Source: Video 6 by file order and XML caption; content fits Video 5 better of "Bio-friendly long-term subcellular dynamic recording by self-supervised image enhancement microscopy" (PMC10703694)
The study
The authors developed DeepSeMi, a self-supervised neural network that learns to remove noise from the noisy recording itself. They use it with confocal microscopy at low laser power to follow living cells and structures linked to cell migration, including retraction fibres and migrasomes (extracellular organelles).

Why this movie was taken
It is one of the long, low-light tests on cultured cells. The same field is shown twice: raw at left, DeepSeMi-processed at right. One channel is shown in yellow; the label is not stated for this movie, nor is the cell line (L929 and NRK cells were cultured). No drug treatment is indicated. The clock runs from 0 to 15437 s, about 127 s between movie frames; the lower-right number appears to be a frame counter. Scale bar 10 µm.

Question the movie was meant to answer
What can be followed over hours of low-light imaging in a region of cell migration, and how do the raw and processed views compare?

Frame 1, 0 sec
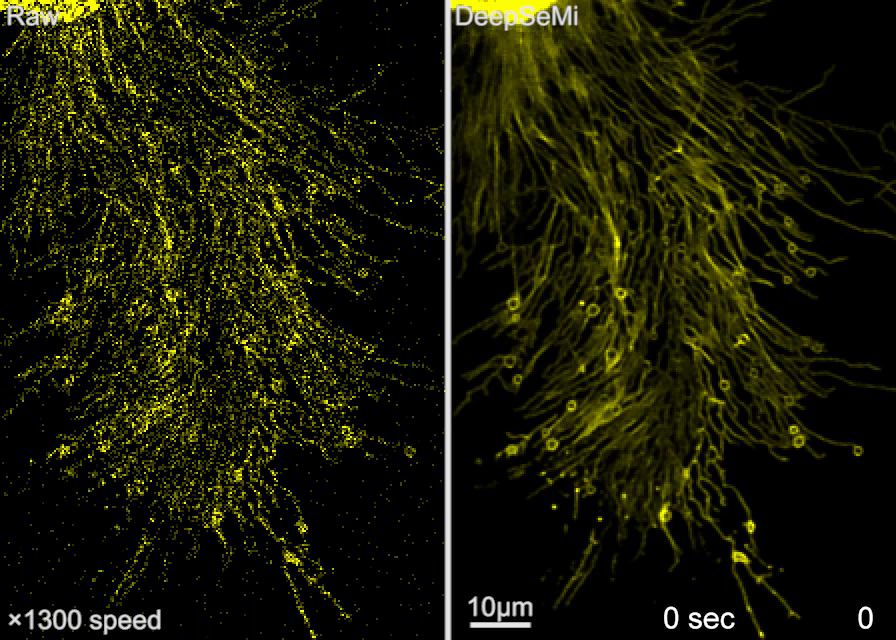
A cell that has crawled across the dish has left its trailing membrane behind it. The very bright mass at one edge of the field is probably part of its body, and from it fans a dense trail of retraction fibres; most end about 90 µm away, and one branched strand reaches about 110 µm. As a migrating cell pulls its rear forward, membrane still anchored to the substrate is drawn into these thin tubes. In other work, migrasomes swell at fibre tips and branch points, where tetraspanins and cholesterol gather into stiff membrane domains. They can fill with vesicles and cytosol, and are released when the fibres break.

Many fibres already carry rings 1–2 µm across, along their length and at free ends, which fits migrasomes. The hollow outline suggests that the unstated label marks membrane, perhaps a tetraspanin such as TSPAN4. Beyond the ends of the farthest fibres lie isolated dots, probably remnants of fibres that have already broken. So the cell has probably been retreating for some time, although one frame cannot show its direction or which migrasomes are still growing.

The recording asks whether low light lets us follow fibres and migrasomes for four hours with little photodamage. The raw view resolves the thicker bundles and a few rings, including one at an outlying tip, but the finest fibres are traceable mainly after processing and deserve more caution.

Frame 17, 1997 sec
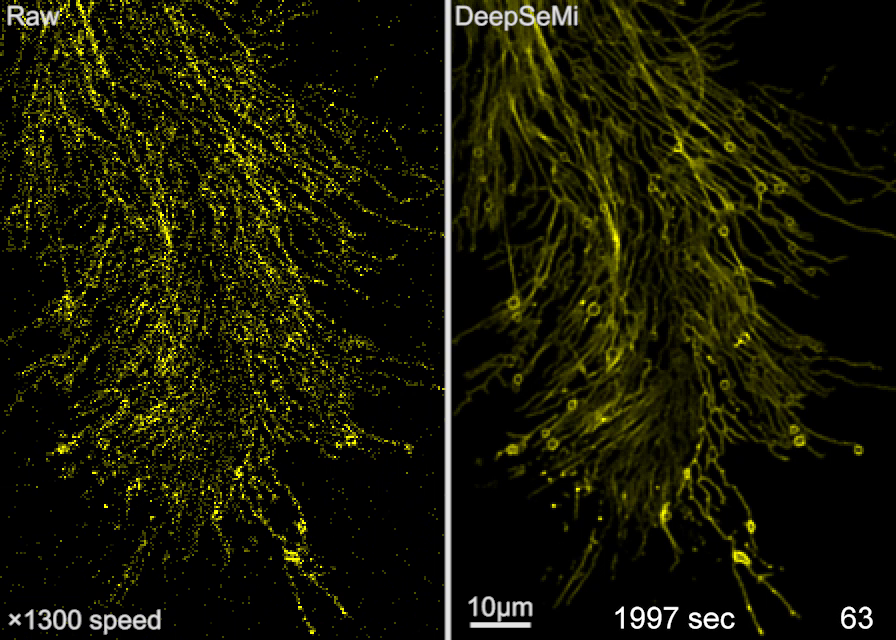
The cell has pulled its rear out of view: the bright body edge is gone by 348 s, so the trail's direction is now clear, with the youngest fibres nearest the departed body and the oldest at the far tips. Over the next half hour the diffuse membrane signal near the body gives way to separate strands and thicker bundles, probably as the last sheet-like membrane leaves and tension draws neighbouring fibres together.

Several new rings appear along this younger part, which fits migrasomes swelling on fibres after they are laid down. The older tip rings hardly change in size or position, so they are probably mature and anchored. Loss also occurs. A ring beside the brightest central bundle does not burst at once: it dims and shrinks from about 730 s and is only a speck by about 1490 s, which fits slow leakage or detachment better than sudden rupture. A branched outer fibre near the body parts from its neighbours by about 850 s and lies in fragments by about 1490 s, and a second beside it is a row of dots by 1997 s. Fibre breakage therefore starts on thin, young, outlying fibres, not on the oldest ones. The new rings are clear only after processing, so their exact number is uncertain.

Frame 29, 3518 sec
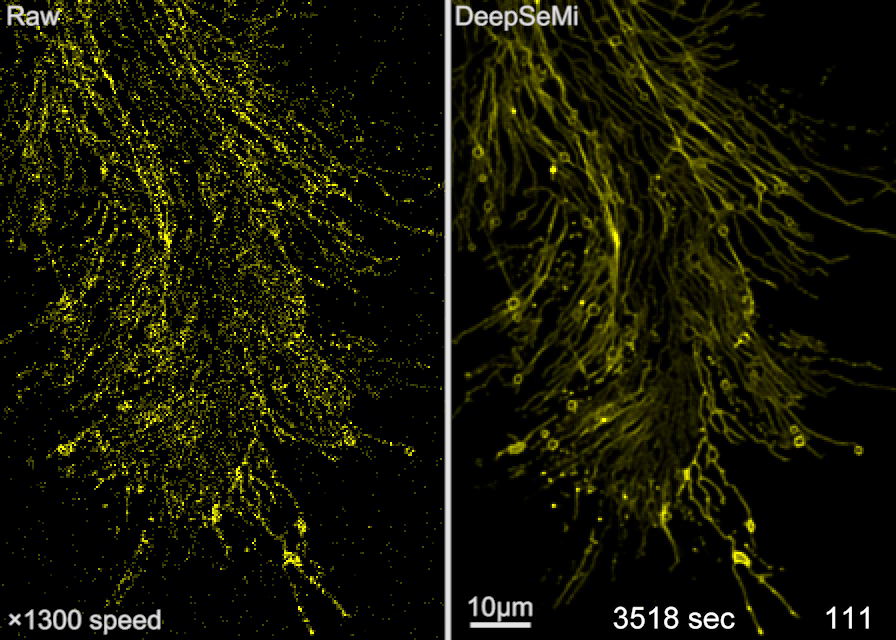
The abandoned trail is now being remodelled more by breakage than by new fibre deposition. Beside the bright central bundle, continuous retraction fibres give way to rows of separate dots from about 2500–2750 s, and on the opposite flank the outermost fibres near the departed cell, already breaking earlier, are mostly dots by 3518 s. Rows of beads fit pearling, in which a jump in membrane tension makes a thin tube swell and constrict at intervals (PMC9950420), followed by severing. In other work, broken retraction fibres become retractosomes, vesicles of 50–250 nm that line up like beads on a string (PMC11473597); these dots are probably the same, though too small to size here. Beside the bundle the raw signal stays within about 5% as fibres become dots, so bleaching does not explain the gaps and the membrane is mostly repackaged in place.

A compact bright spot appears near this flank at about 2120 s and persists in both views; it may be membrane recoiled from a broken fibre, or a small vesicle. Further rings become visible on the younger fibres, consistent with continued migrasome growth. Most rings at the distal tips hold their size and position, which supports their own anchorage to the substrate, although one at the outer edge becomes a filled, elongated patch and several on the opposite flank fade.

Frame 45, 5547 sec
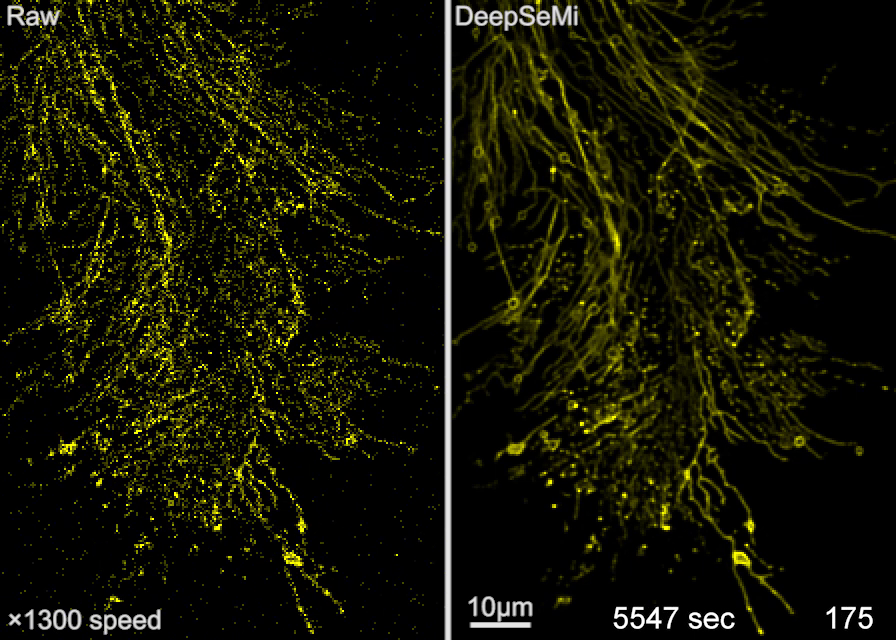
Fragmentation now spreads through the oldest, distal part of the trail, while the inner fibres nearer the departed cell mostly stay continuous; only the thin outer fringe there is already dots. The fine fibres at the far end break into dots, clearly so by about 4500 s, and a long outlying fibre there is reduced to scattered remnants. Beading then becomes obvious in the centre and in the outer distal lobe by about 5200 s. The remnants stay roughly along the former fibre paths, which fits thin tubes pearling and severing in place rather than being reeled in by the cell. The raw signal of the distal fan stays almost constant while it turns to dots, so the marker-bearing membrane is conserved and bleaching is not the cause; the outer distal lobe loses somewhat more.

Thicker strands survive better: the central bundle and the branched distal strand persist, and beside the bundle fewer, straighter strands stand out, probably because neighbouring fibres merge or are pulled taut as weaker ones fail. Several migrasome-like rings hold their places, but one of a close pair at the outer tip is no longer distinct, so anchorage does not guarantee survival. The many new dots form within minutes along fibres, as retractosomes do in other work, whereas migrasomes take hours and form at tips and branch points (PMC11473597), so most are probably not new migrasomes.

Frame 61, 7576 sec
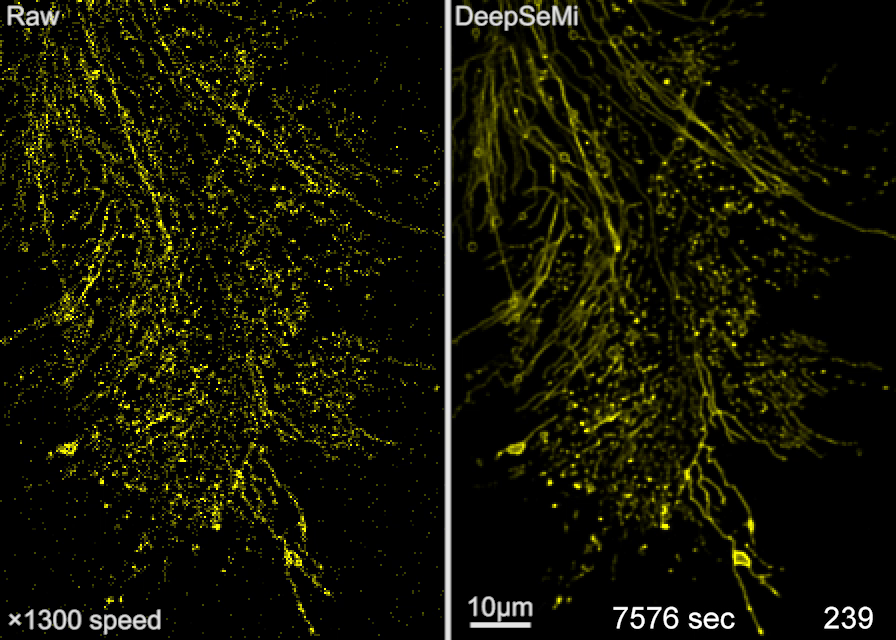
The breakup now works inward through the younger retraction fibres on the flank whose outer fringe broke first, so nearness to the departed body gives no lasting protection. The thick strand bordering the central zone, continuous at 5547 s, is a chain of beads by about 6560 s. Next to it, the broad flank fan breaks into scattered dots along its outer side, while its inner fibres gather into a narrow, straight bundle, clear by about 7200 s. The short side branch joining this bundle persists until then but is lost by about 7450 s. Probably the weaker fibres sever or lose their anchors, and tension lets the survivors straighten and zip together; one long fibre still holds the bundle far out.

Thick strands and several migrasome-like rings on the opposite flank stay in place. The branched distal strand also persists, but it is not static: one terminal prong shortens by about 4 µm, mostly before 7100 s, as if its tip anchor let go, and the large swelling near its end continues to enlarge. Membrane or fluid from the prong may be draining into the swelling. The distinct ring in the outer distal lobe is no longer resolved: ruptured, released or out of focus. The raw view confirms the surviving bundles and the lost strand, but not every processed dot.

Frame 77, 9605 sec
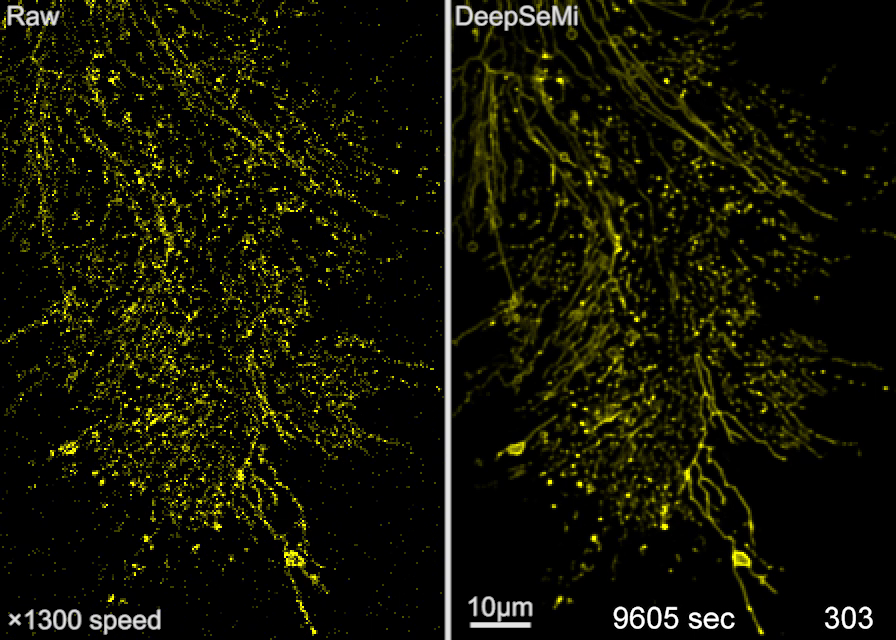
The thickest fibres now fail too. The central bundle is continuous at 8210 s, but by 8590 s a gap has opened beside its arched proximal end. The arch was already there before the break; it keeps its curve for about ten minutes and then collapses into compact spots by about 9500–9600 s. At the distal end a bright segment stays straight until about 8720 s and is wavy by 8971 s. Loss of straightness fits release of tension, while the slow collapse suggests that severed membrane rounds up against adhesion to the dish rather than snapping back. The raw view shows the same loss.

Tension is also relaxing nearby: the cross-fibre at the proximal apex of the neighbouring flank slips about 4–5 µm outward along the trail between about 7070 and 9350 s, away from the departed cell. That fits a failed proximal anchor better than a pull from the unseen cell.

The branched bundle on that flank has splayed and largely gone by 8590 s, leaving dots around its outer anchor point, and the opposite flank loses its long outer fibre. Thickness therefore delays breakage rather than preventing it. Several migrasome-like rings, including one beside the severed bundle, keep their positions, so they are probably held by their own adhesions. The branched distal strand persists too: its upper swelling shrinks away, while the large one keeps enlarging.

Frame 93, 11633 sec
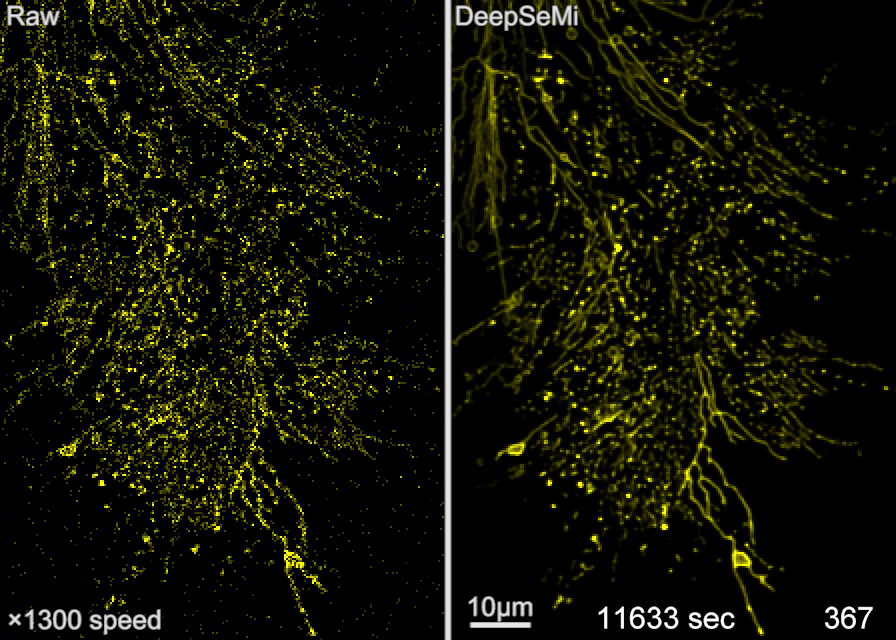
The trail returns mainly to gradual fragmentation. In the fan that spreads distally from the surviving central strands, long parallel fibres are progressively replaced by rows of dots. Remnants stay near the old fibre paths, so pearling and severing in place again seem likelier than recoil. The arched remnant of the severed bundle remains as compact spots and short pieces, as expected of slack membrane that has rounded up.

On the flank where surviving fibres had zipped into a straight bundle, the bundle comes apart from its outer end. One of its two main strands loses its outer course by about 10,100–10,400 s, within some ten minutes, and its free end curves aside; the other ends well short of its former reach by about 11,400 s, while the proximal fibres separate. The raw signal there falls as well, by about a fifth along the first strand to fail, so this is real loss of membrane from the bundle. A strand that parts and then bends suggests that zipped fibres, too, were held straight by tension.

Several migrasome-like rings beside these failing fibres hold their size and position, strengthening the case for their own anchorage. The opposite proximal bundle draws into a tighter cord, and the branched distal strand also persists, so local adhesion and bundling probably matter more than age alone.

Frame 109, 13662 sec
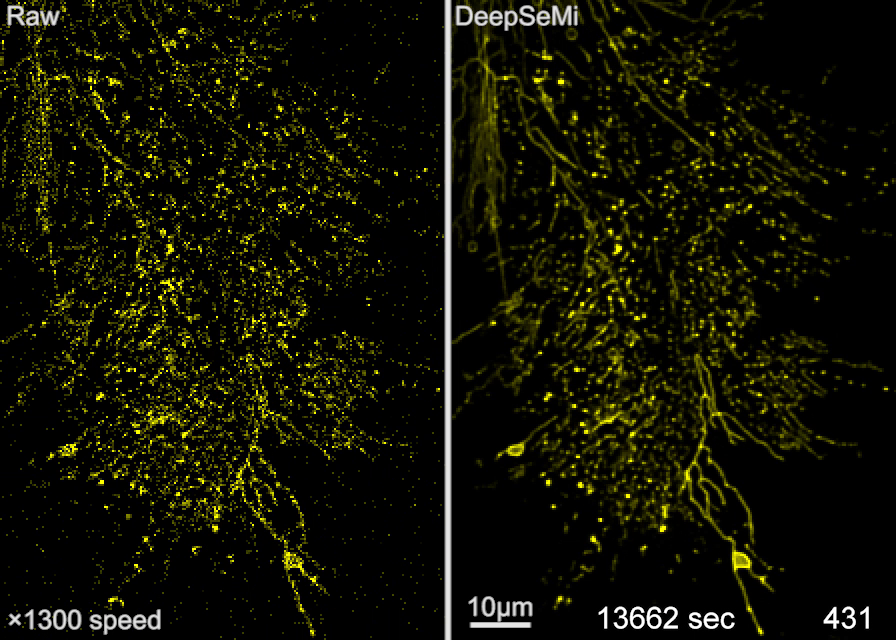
Fragmentation now takes most of the zipped flank bundle, and it moves toward the departed cell. Several parallel retraction fibres are still continuous there at about 12,270 s, but their number falls from about 12,650 s, and by 13,662 s one main strand remains amid dots and short pieces. The raw signal in the proximal part of the bundle falls by about 14% over the same interval while the branched distal strand keeps its signal, so some membrane truly leaves this region and bleaching is not the cause.

Migrasome-like rings fare unevenly. At least two beside this bundle keep their size and position, but others on or against the failing fibres are no longer distinct. This qualifies the case for independent anchorage: some probably have their own adhesions, while others may rupture or detach with their fibre.

Fibres converging on the bright central node also break up distal to it, leaving beads and short segments near their old paths. Raw signal there hardly changes, as expected if pearling only repackages the membrane. The opposite proximal bundle and the branched distal strand keep their course, so local anchorage probably still sets survival; the large swelling on the strand goes on enlarging.

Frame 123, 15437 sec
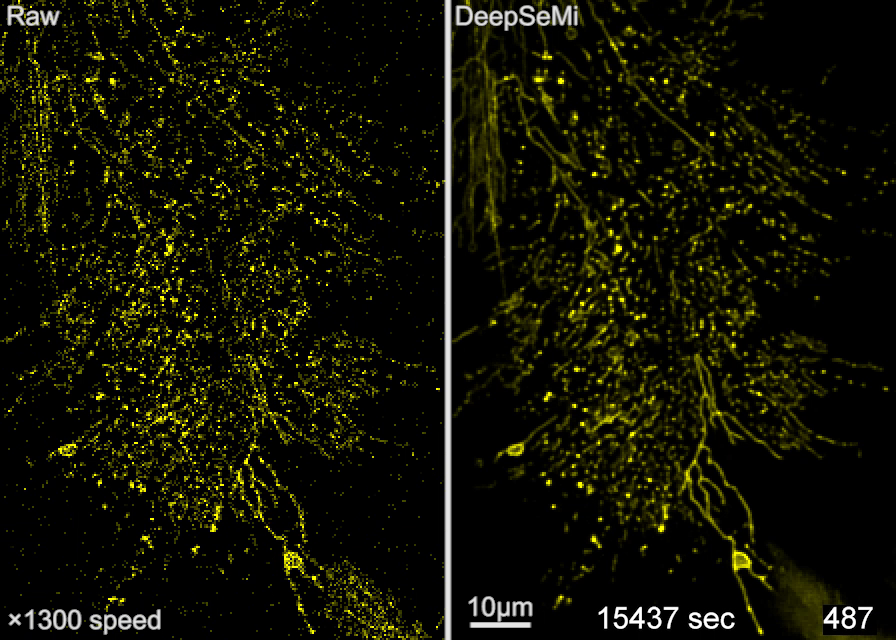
A cell margin now enters the field at the old, distal end of the trail, while the abandoned membrane itself changes little. A broad, diffuse patch appears there by 14,803 s, advances about 10 µm in the next ten minutes, and by 15,437 s has narrowed into a wedge beside the tip of the branched distal strand. That speed and sheet-like form fit a thin protrusion, probably a lamellipodium. It comes from the end opposite the departed body, so it is more likely another labelled cell, though a returning one cannot be excluded. Raw and processed views both show it.

The strand and its filled swelling keep their shape as the margin nears, with no visible pulling or uptake. In other work, neighbouring cells can take up migrasomes, but this movie ends too early to test that here.

Breakup has slowed: fragments and several rings hold their places, as expected of severed, substrate-bound membrane. The proximal bundle thins only slightly at its distal fringe.

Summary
A migrating cell leaves retraction fibres, membrane tubes that stay anchored to the dish as its rear withdraws. At 0 s a dense trail already carried rings 1–2 µm across, probably migrasomes. The cell body left view by 348 s, and more rings became visible on younger fibres over the next hour.

Breakage then dominated. It began before 1500 s on thin outer fibres near the departed cell, produced rows of dots beside the central bundle from about 2500–2750 s, filled the distal trail by 5200 s and worked inward through the younger flank by 7576 s. Dots stayed near the old fibre paths, which fits pearling and severing in place, and they are probably retractosomes, the small vesicles that form from broken retraction fibres (PMC11473597). Some surviving fibres straightened and bundled, probably under tension. The thick central bundle parted between 8210 and 8590 s; its remnants went slack and rounded up over the next 15 minutes. Gradual fragmentation followed. By 15,437 s most of the trail was fragments and few rings remained, but a branched distal strand and part of a proximal bundle survived. A cell margin, probably a lamellipodium, reached the distal end from 14,803 s.

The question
The movie answers this partly. Low-light imaging followed fibre bundling, fragmentation and loss, ring appearance and disappearance, and an arriving cell margin for over four hours. The raw view alone shows the departing body (0 s), central bundle loss (8210–8590 s), persistence of the branched strand (0–15,437 s) and the new margin (14,803–15,437 s). The strand's raw signal stays within about 10% throughout, so bleaching does not explain the breakage. Its processed brightness rises by about a quarter, so intensities should be read from the raw view. Processing makes fine fibres and many rings traceable, clearest at 0 and 3518 s, and separates beads from continuous tubes at 7576 s. Without a cleaner reference, individual faint dots and gaps cannot be verified. Without an unilluminated control, photodamage cannot be excluded as a cause of breakage, and ring and dot identity needs a known marker.

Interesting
1. Abandoned fibres may store tension for hours. The central bundle parted within about 380 s, its distal part then lost its straightness, and a neighbouring cross-fibre slipped 4–5 µm away from the departed cell, whereas finer fibres beaded in place. Confidence is moderate: fast recoil was not caught, and the severed end was already arched before the break. Laser-cutting single fibres and measuring recoil would test this.

2. The branched distal strand lies among the oldest membrane yet kept its main course throughout, so age alone does not set survival. It was still changing: one prong shortened by about 4–5 µm, an upper swelling shrank away, and a larger swelling roughly doubled in area and raw signal, perhaps by taking up their membrane and contents. The strand may have stronger adhesions or internal cytoskeleton, or come from another cell. These changes are certain; their cause is a guess. Integrin, actin and tubulin labels, with wider-field tracking of its origin, would help.

3. Migrasome-like rings have limited lifetimes. Most rings present at 0 s, including an outlying tip ring still visible at 3518 s, were no longer distinct by 7576 s, often where fibres were breaking; one dimmed and shrank over more than ten minutes. This could mean leakage, rupture, release or detachment. Confidence in loss is moderate: bleaching is unlikely, but small rings may leave focus. A tetraspanin marker, a luminal dye and z-stacks could distinguish these fates.

